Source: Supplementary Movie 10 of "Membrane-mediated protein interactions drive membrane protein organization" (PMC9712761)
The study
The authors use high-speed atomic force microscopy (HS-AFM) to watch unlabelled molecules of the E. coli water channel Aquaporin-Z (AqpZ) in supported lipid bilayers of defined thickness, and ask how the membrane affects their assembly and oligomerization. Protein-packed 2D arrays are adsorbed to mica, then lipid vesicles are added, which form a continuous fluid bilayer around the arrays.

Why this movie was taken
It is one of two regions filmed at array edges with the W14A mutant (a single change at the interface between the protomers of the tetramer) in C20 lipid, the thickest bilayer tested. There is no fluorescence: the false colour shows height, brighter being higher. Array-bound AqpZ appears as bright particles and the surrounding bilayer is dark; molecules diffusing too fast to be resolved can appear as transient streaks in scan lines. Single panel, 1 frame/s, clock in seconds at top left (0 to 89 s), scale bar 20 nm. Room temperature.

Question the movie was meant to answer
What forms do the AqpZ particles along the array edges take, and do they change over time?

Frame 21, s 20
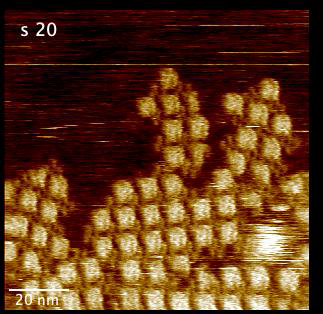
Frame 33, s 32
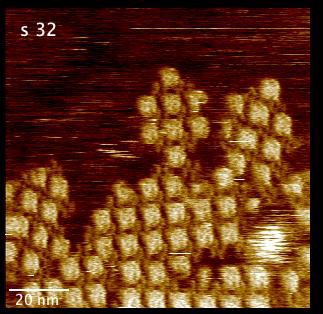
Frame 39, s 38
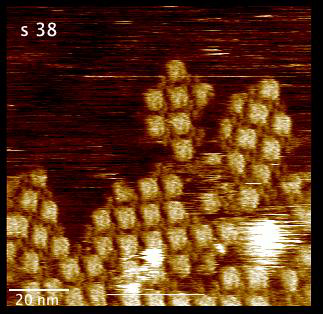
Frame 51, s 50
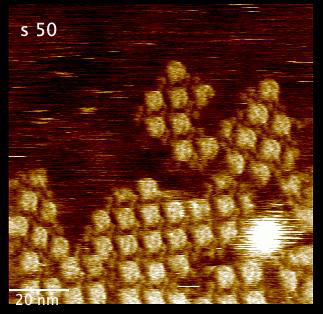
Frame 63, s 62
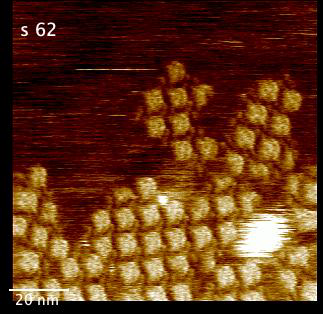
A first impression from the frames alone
Partial particles tend to keep the half touching the array and lack the half facing lipid. Seen: the finger member keeps its inner half at 19-20 s. The bar at the right end of the rows (about 40-50 s, and again at 86-89 s) sits closer to its row neighbour than a lattice spacing, as expected if only the neighbour-facing half of a square remains. The left-shoulder particle loses a corner before shrinking. Inference: protomers facing thick C20 lipid may leave first, while those touching neighbouring tetramers are clamped. This would make tetramer disassembly directional and set by the local environment, which is more specific than saying the edge is unstable. Protomers were not counted.

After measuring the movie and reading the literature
Broken water channels keep their array-touching half
At the edge of a packed sheet of mutant water channels, four-part channels that have lost one or two parts usually (20 of 26 sites in two movies) miss the parts facing open lipid and keep those touching the sheet, as the source paper already states and draws.

AqpZ is a square of four protomers. In this movie the W14A mutant, with a weakened protomer interface, sits at array edges in thick C20 lipid. The first reader noticed that incomplete squares seem to keep the side touching the array, and suggested that lipid-facing protomers leave first.

First, what could not be tested: whether neighbour contact causes the retention, and what happens in thinner lipid, where partial particles are nearly absent (0.4-1.1% in Movie 5, C18).

The observation holds as a tendency. I predicted where each edge tetramer should be centred from its intact neighbours and asked which way mass was missing. In Movie 10, 88% of 48 partial windows miss mass toward lipid, against 46% for intact edge particles. By site it is 12 of 16 there and 8 of 10 in Movie 9, so 20 of 26, but only 14 of 26 within 60 degrees. The bias survives three thresholds and a stricter measure of lipid direction that leaves out the particle's own vacated corner. Artificially erased halves are recovered with 6 degree error, and missing sides do not follow the scan axis.

Eleven sites in the two movies were seen full and later partial. Nine show a clear quadrant loss, and in all nine the most-lost quadrant is on the lipid side, one a near tie and one shallow; the other two are weak calls. At one site, the left shoulder, the steps are resolved: one outer quadrant goes at about frames 21-25, the other at about frame 51, the remnant at about frame 79, and a full particle is back by frame 86. Against the reading, six of 26 sites do not point to lipid, and the row-end bar lies beside a saturated blob.

The interpretation is partly supported. The loss of lipid-side protomers is seen. Clamping is inferred. A remnant holding only lipid-facing protomers would diffuse too fast to be seen and would count as a vanished particle, so survivorship cannot be separated.

None of the main idea is new. The source paper says array molecules stabilise protomers, so two-neighbour particles become only trimers or dimers. Fig. 4 circles these particles and draws the retained protomers against the array, and the times of Fig. 4c match the shoulder; Fig. 5 repeats it. What is left is an angular measurement and one refilled site. I score it low.

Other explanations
(1) Survivorship: any half may leave, but only array-attached remnants stay visible (about 35% as a major contributor; not exclusive of the best explanation). For: the paper says detection needs more than one contact. Against as sole cause: in 9/9 clear full-to-partial transitions the lipid-side quadrant fell most; but transitions that left a detached remnant would simply look like a vanished particle and were not counted, so this does not exclude it.
(2) Tip or scan artefact (about 3%). Against: missing sides in all directions, unbiased intact controls, states lasting tens of frames.
(3) Dim opposite-facing tetramers mistaken for partial bright ones (about 7% overall, higher at weak sites such as 296,159). Against: 11 sites were full bright particles first.
(4) Tilting or sinking of a whole tetramer at the edge (about 8%). Height alone cannot exclude it; the stepwise quadrant drops at the shoulder favour loss.
(5) A loosely bound tetramer present part of the time (about 3%). Against: single frames at the shoulder show the same partial shape.

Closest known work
PMC9712761 (opened): the source paper, nearest known; same claim, same particles. Left as new: only the angular measurement with controls, and one site that empties and refills. PMC11668299 (opened): review citing this study; no edge directionality in the passages read. PMC10178869 (opened): AqpZ stacking in detergent and nanodiscs, a different kind of oligomerization. PMC5974397 (not opened): rhodopsin oligomeric states by HS-AFM. PMC6412381 (not opened): oligomerization-impaired GlpF.

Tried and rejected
Direction from bright neighbours only gave the same sign but was crude, because contact partners are the dim opposite-facing tetramers. Movie 5 first returned no particles because its lattice is larger in pixels; after rescaling it gave almost no partials. Lipid direction measured too close to the particle was a possible circularity; repeated from 15 px outward and, for transitions, from before the loss, with the same result. Row-end site not used as key evidence (saturated blob). Template fitting was replaced by quadrant means. Four literature searches found no separate report of directional protomer loss at array edges.

